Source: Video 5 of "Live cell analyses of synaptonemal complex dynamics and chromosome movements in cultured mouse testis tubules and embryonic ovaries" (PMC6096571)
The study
The authors made transgenic mice expressing mCherry-tagged SYCP3, a component of the axial/lateral elements of the synaptonemal complex (the protein structure that joins homologous chromosomes in meiosis). They film meiotic cells inside cultured seminiferous tubule fragments or embryonic ovaries to study how chromosomes and nuclei behave.

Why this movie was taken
It is one of five movies each following one bivalent (a pair of homologous chromosomes) in a diplotene spermatocyte, a late prophase stage. The cell is from a Sycp3+/− male carrying N-terminally tagged mCherry-SYCP3 (CSYCP), shown in gray; it labels the chromosome axes. Tubule fragments were kept at 33 °C in a gel and imaged by Airyscan confocal microscopy. Single panel, one optical plane, 30 s between frames, 4 min 30 s in total; printed clock; no scale bar. The red and green arrowheads were added by the authors to mark sites on the bivalent where its two axes are apart; the green site was the one tracked.

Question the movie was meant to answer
Does the spacing between the two axes of a bivalent change over minutes, and if so, where along it and in what manner?

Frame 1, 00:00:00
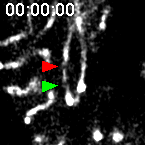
In late meiotic prophase, a spermatocyte takes apart the scaffold that paired its homologous chromosomes. Each homolog folds its chromatin into loops along a protein axis containing cohesin, SYCP2 and SYCP3; through pachytene, SYCP1 filaments hold two such axes about 100 nm apart. In diplotene those filaments are lost and the axes separate, while chiasmata keep the homologs joined until anaphase I. mCherry-SYCP3 marks the axes, not the links between them.

Two strands run side by side here, each ending in its own SYCP3-rich swelling, and converge toward the opposite end. Both arrowheads touch just one strand, so that strand is probably the bivalent: two axes lying so close that they mostly read as one line. It is nearly as broad and bright as neighbouring chromosomes, whereas the widely opened axes in a companion movie are thin and dim and meet in one shared swelling. The unmarked strand would then be another bivalent, though two well-separated homologs remain possible. The swellings are probably centromeric: SYCP3 accumulates there in diplotene, and centromeres are among the last regions to desynapse (PMC3386176), which fits one swelling per bivalent.

The marked strand dims sharply at the red site and thins at the green one, as if its axes were loosening there, but no gap is resolved yet.

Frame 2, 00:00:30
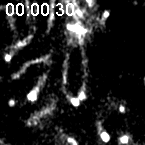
The swollen ends of the two strands come together, while the marked bivalent itself looks closed. It passes both marked sites as one thin, dim line, and the authors place no arrowheads in this frame. Any local opening between its axes has therefore closed, narrowed below resolution or turned edge-on; SYCP3 cannot show whether SYCP1 has rejoined them.

The swellings, separate at the start, now touch, mainly because the unmarked strand's end has advanced. Just behind them the strands stand slightly farther apart than before and their mid-region spacing is unchanged, so they bend as flexible threads. If they are two bivalents, this is contact between neighbouring centromeric ends, which share heterochromatin clusters in many mouse spermatocytes; if they are homologs, it is not renewed synapsis along the arms.

Thermal motion or pulling on telomeres could do this. In earlier prophase dynein pulls telomeres through SUN1–KASH5, but in diplotene telomeric SUN1 falls and telomere speed drops from about 0.13 to 0.083 µm/s (PMC4263375). Neighbouring axes have also changed course, and a dense SYCP3 mass now covers the converging end, so some of the approach may be tilt.

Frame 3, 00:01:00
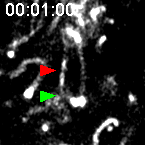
The marked bivalent may be starting to open at the green site. Its strand is bright and single past mid-length, dims at the red site without a resolved gap, and near the green site seems to fork into two faint limbs just behind its swelling. This would be local desynapsis next to a centromeric end that remains joined, but a neighbouring bivalent's diffuse axes overlap the same place, so one limb could belong to the neighbour.

The swellings of the two strands stay together for a second interval, now side by side as one two-lobed body. A momentary brush is less likely, though contact, fusion and overlap in depth cannot be told apart. The strands themselves remain as far apart as before, so closure at the tips has not spread along them as zippering would.

The marked strand descends almost straight, then turns sharply toward its swelling through the faint stretch. That stretch may be flexible because its axes have loosened, pushed aside by the crowding neighbour, or leaving the plane. Other axes have again shifted by differing amounts, suggesting chromosome movement or plane change beyond simple nuclear drift.

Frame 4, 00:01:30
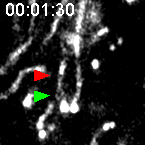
The marked bivalent opens a small loop at the green site. Just behind its swelling the strand divides into two faint limbs about one and a half strand-widths apart, with a darker gap between them, and both reach the swelling. The likeliest reading is local separation of the homologs' axes beside a centromeric end that stays joined; in fixed spermatocytes, too, desynapsis can begin next to centromeres that keep SYCP1 between them (PMC3386176). Separated sister axes or a twist remain possible. At the red site the strand only dims, without a resolved gap, so loosening there is unproven.

The terminal region also swings sideways, relaxing the sharp bend seen at 1:00: the paired swellings move beneath the marked strand. They have eased apart into teardrops joined by a narrow neck, so they were probably in close contact rather than fused. The two strands draw modestly closer, then keep their spacing farther along.

The diffuse neighbour has left the bend, which unmasks the loop and may have released crowding. Neighbours across the nucleus also changed, so a tilt that turns an existing loop to face the viewer could add to the apparent opening.

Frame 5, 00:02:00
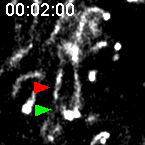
The marked bivalent keeps its green-site loop, fainter but somewhat longer. Its strand is bright down to a bead, then continues as two dim limbs about as far apart as at 1:30 before reaching the swelling. The opening therefore lasts at least two frames without spreading up the strand; the red site is still one dimmer line. Persistence makes noise a poorer explanation, though depth may still affect how wide the loop looks.

The bivalent's end meanwhile slips back toward the unmarked strand, restoring much of the earlier bend, and the two swellings again form one broad, lobed body. The two strands spread slightly, so their approach at 1:30 was temporary. This back-and-forth fits flexible strands whose ends are held or confined near each other.

The unmarked strand can now be followed through the dense SYCP3 mass to a hooked end with its own knob. If that line is continuous, it is a whole chromosome pair with two ends, which favours two separate bivalents; an overlapping neighbour could look the same.

Both strands travel toward their swollen ends along with most neighbours, by unequal amounts: probably nuclear drift plus individual chromosome motion.

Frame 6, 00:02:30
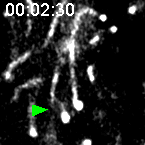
The marked bivalent forks at the green site. Past its last bright bead the strand divides into two dim limbs, nearly two strand-widths apart at most: one slants to the swelling, while the other runs straight on and fades before closing the loop. The second limb has probably left the plane, or belongs to faint material behind. The authors no longer mark the red site, where the strand still reads as one line, so the lasting separation is confined to the centromere-proximal stretch.

The swollen ends of the two strands come apart after about two minutes together, so whatever kept them close is not a rigid clamp. The unmarked strand's swelling draws back toward the dense mass, while its partner stays farther out beyond the fork. The strands' mid-region spacing barely changes, so this parting is local to the ends. Brief contact between two centromeric ends in a shared heterochromatin cluster would allow it, as would a loose tether.

Some neighbours on opposite sides shift in opposite directions, which could mean rotation, although rotation almost ceases in diplotene (PMC4263375). In-plane rotation could not separate the swellings; tilt could, by uncovering an overlap.

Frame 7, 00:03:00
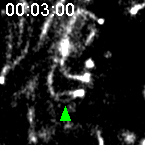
The marked bivalent's loop is now plainest: two thin limbs leave the strand at the bend, run apart for a short stretch about one and a half to nearly two strand-widths apart, and meet again at the swelling. Each limb carries less than half the peak signal of the unsplit strand, as expected when a paired line divides into its two axes. The joined tip fits centromeric synapsis outlasting that of the adjacent arm, though SYCP1 is unseen and sister-axis separation is not excluded.

The ends of both strands swing together toward neighbouring chromosome ends, by about half the visible arm length in 30 s, the largest movement so far. Both bend sharply while the dense mass barely moves, so whole-nucleus drift or rotation alone cannot explain it. The swellings keep their distance from each other, so they travelled together. They now lie beside other bright ends bordering a signal-poor region, probably the nuclear edge, where a shared pull on telomeres is plausible; tilt could exaggerate the bend. The loop sits at the bend, so an opened stretch may be more flexible, or bending may open it. The change of orientation may also simply present the loop face-on.

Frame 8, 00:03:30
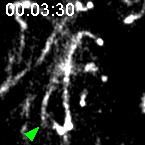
The marked bivalent swings back with its local opening retained. The strand runs out to the green site, splits into two faint limbs around a small dark gap, and turns sharply into its swelling. The opening is about as wide as at 3:00 but looks shorter, so bending the arm and straightening it again has neither zipped the axes shut nor driven the opening along the strand. The fading at the turn is thus partly the division of one line into two, though depth may add to it.

The ends of both strands return by roughly half the visible arm length relative to the dense SYCP3 mass, and their swellings touch in a V. The separation seen since 2:30 was therefore reversible. Most neighbours drift the same way by smaller, unequal amounts, so drift explains only part of this. Release of a pull on the ends, or an opposing one, could straighten the arms; tilt remains possible.

While the tips close, the strands stand slightly wider apart along the middle. The unmarked strand re-extends almost fully and still continues through the dense mass to its hooked knob, moving with that mass, which strengthens the view that it is a separate bivalent.

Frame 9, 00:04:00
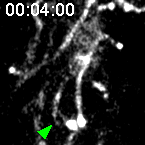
The marked bivalent holds its local opening while being carried along with its surroundings. Near the green site its strand divides into a straight limb and one that slants to the swelling, separated by a clear dark gap nearly two strand-widths wide. The straight limb curves back toward the swelling but fades before a closed loop can be followed. Above the fork the strand remains one line. The fork has therefore stayed next to the centromeric end for several frames despite large movements: stable local desynapsis is likelier than a passing twist.

Most neighbours drift the same way by comparable amounts, so nuclear drift or rotation probably dominates the motion. The spacing between the two strands barely changes, and the V of their swellings has become two rounded bodies with a hairline cleft, again favouring contact over fusion.

The dense SYCP3 mass shifts somewhat more than the tips, so the unmarked strand leans near it. The mass also shows a side arm toward the marked strand, with faint material partly bridging the space. The two strands could meet there, but overlap could mimic this. The unmarked strand's continuation toward the far knob is fainter and broader, probably leaving the plane.

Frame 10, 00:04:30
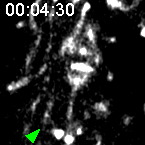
The marked bivalent still appears divided at the green site, though it is leaving view. Its strand has dimmed to a faint line that splits near the arrowhead, with a thin limb reaching toward the swelling; the signal is too low to measure any change in width. The swollen ends of the two strands part slightly, the unmarked strand's moving farther out, while the strands keep their spacing and drift with their neighbours.

Both strands have dimmed and the unmarked one blurs before its swelling, so the arms have probably tilted or left the plane. A third bright body beside the tips is probably another chromosome's end entering it. The dense SYCP3 mass shows a V of strands beneath a bright bar, with no visible branch to the marked strand. The suggestion at 4:00 that the two strands meet there is therefore weakened.

Across the movie, the marked bivalent probably goes from a single line at 0:30 to a short split beside its swelling from 1:30 onward. The split persists while the arm bends and straightens and does not visibly run up it. This fits local desynapsis behind a still-joined centromeric end, with tilt and depth limiting how well its width can be followed.

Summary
In diplotene, homologous chromosomes lose the SYCP1 filaments that held their axes together, while chiasmata keep them joined. mCherry-SYCP3 shows the axes but neither link. Two strands lie side by side here, each with its own SYCP3-rich, probably centromeric swelling. The marked strand is probably the bivalent, its two axes mostly read as one line, and the other a neighbouring bivalent; two widely parted homologs are less likely but not excluded. The marked strand was one thin line at 0:30, perhaps forked at 1:00, and from 1:30 split into two faint limbs just behind its swelling, plainest at 3:00 and 4:00. The tip stayed joined. This resembles desynapsis starting beside centromeres that keep SYCP1 (PMC3386176). Meanwhile the two strands' ends touched at 0:30, parted by 2:30, swung sideways together at 3:00, and swung back to touch at 3:30, with a small gap at 4:30. Chromosomes thus flex and travel while axis separation stays local.

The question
Yes, probably, and locally. At the green site, next to the swelling, the axes go from unresolved at 0:30 to about one and a half strand-widths apart at 1:30 and nearly two at 4:00. The split stays in the same short stretch and does not visibly run along the arm. At the red site the strand dims early on, but no gap is resolved; the authors mark it only until 2:00 and leave both sites unmarked at 0:30, so it may have opened and closed below what this plane resolves. Whether the green site closed between 0:00 and 0:30 is likewise unclear. A loop turning from edge-on to face-on would also seem to open, and one bivalent gives no general rate. The wider spacing between the two strands also fluctuates, but probably is not the bivalent's own gap.

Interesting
1. The marked bivalent opens beside its swelling while the tip stays joined (1:30 to 4:00). Centromeric synapsis may outlast that of the adjacent arm. Fairly sure of the split; less sure it separates homologs rather than sister axes. Test: fast 3D imaging with tagged SYCP1 and a centromere marker.

2. The ends of both strands swing together while the dense mass barely moves (3:00), then return (3:30). Pulling through the envelope may persist into diplotene, although telomere movement and telomeric SUN1 are reduced then (PMC4263375). Fairly sure this exceeds whole-nucleus drift in the plane; unsure of the force. Test: track telomeres and envelope in 3D, with and without microtubule or dynein inhibition.

3. The marked strand repeatedly bends where it is split (2:30, 3:00, 3:30). A pair of separated axes may be a more flexible hinge than a synapsed pair, or bending may prise them apart. Low confidence, since tilt could contribute. Test: correlate axis separation with curvature in 3D across many bivalents.

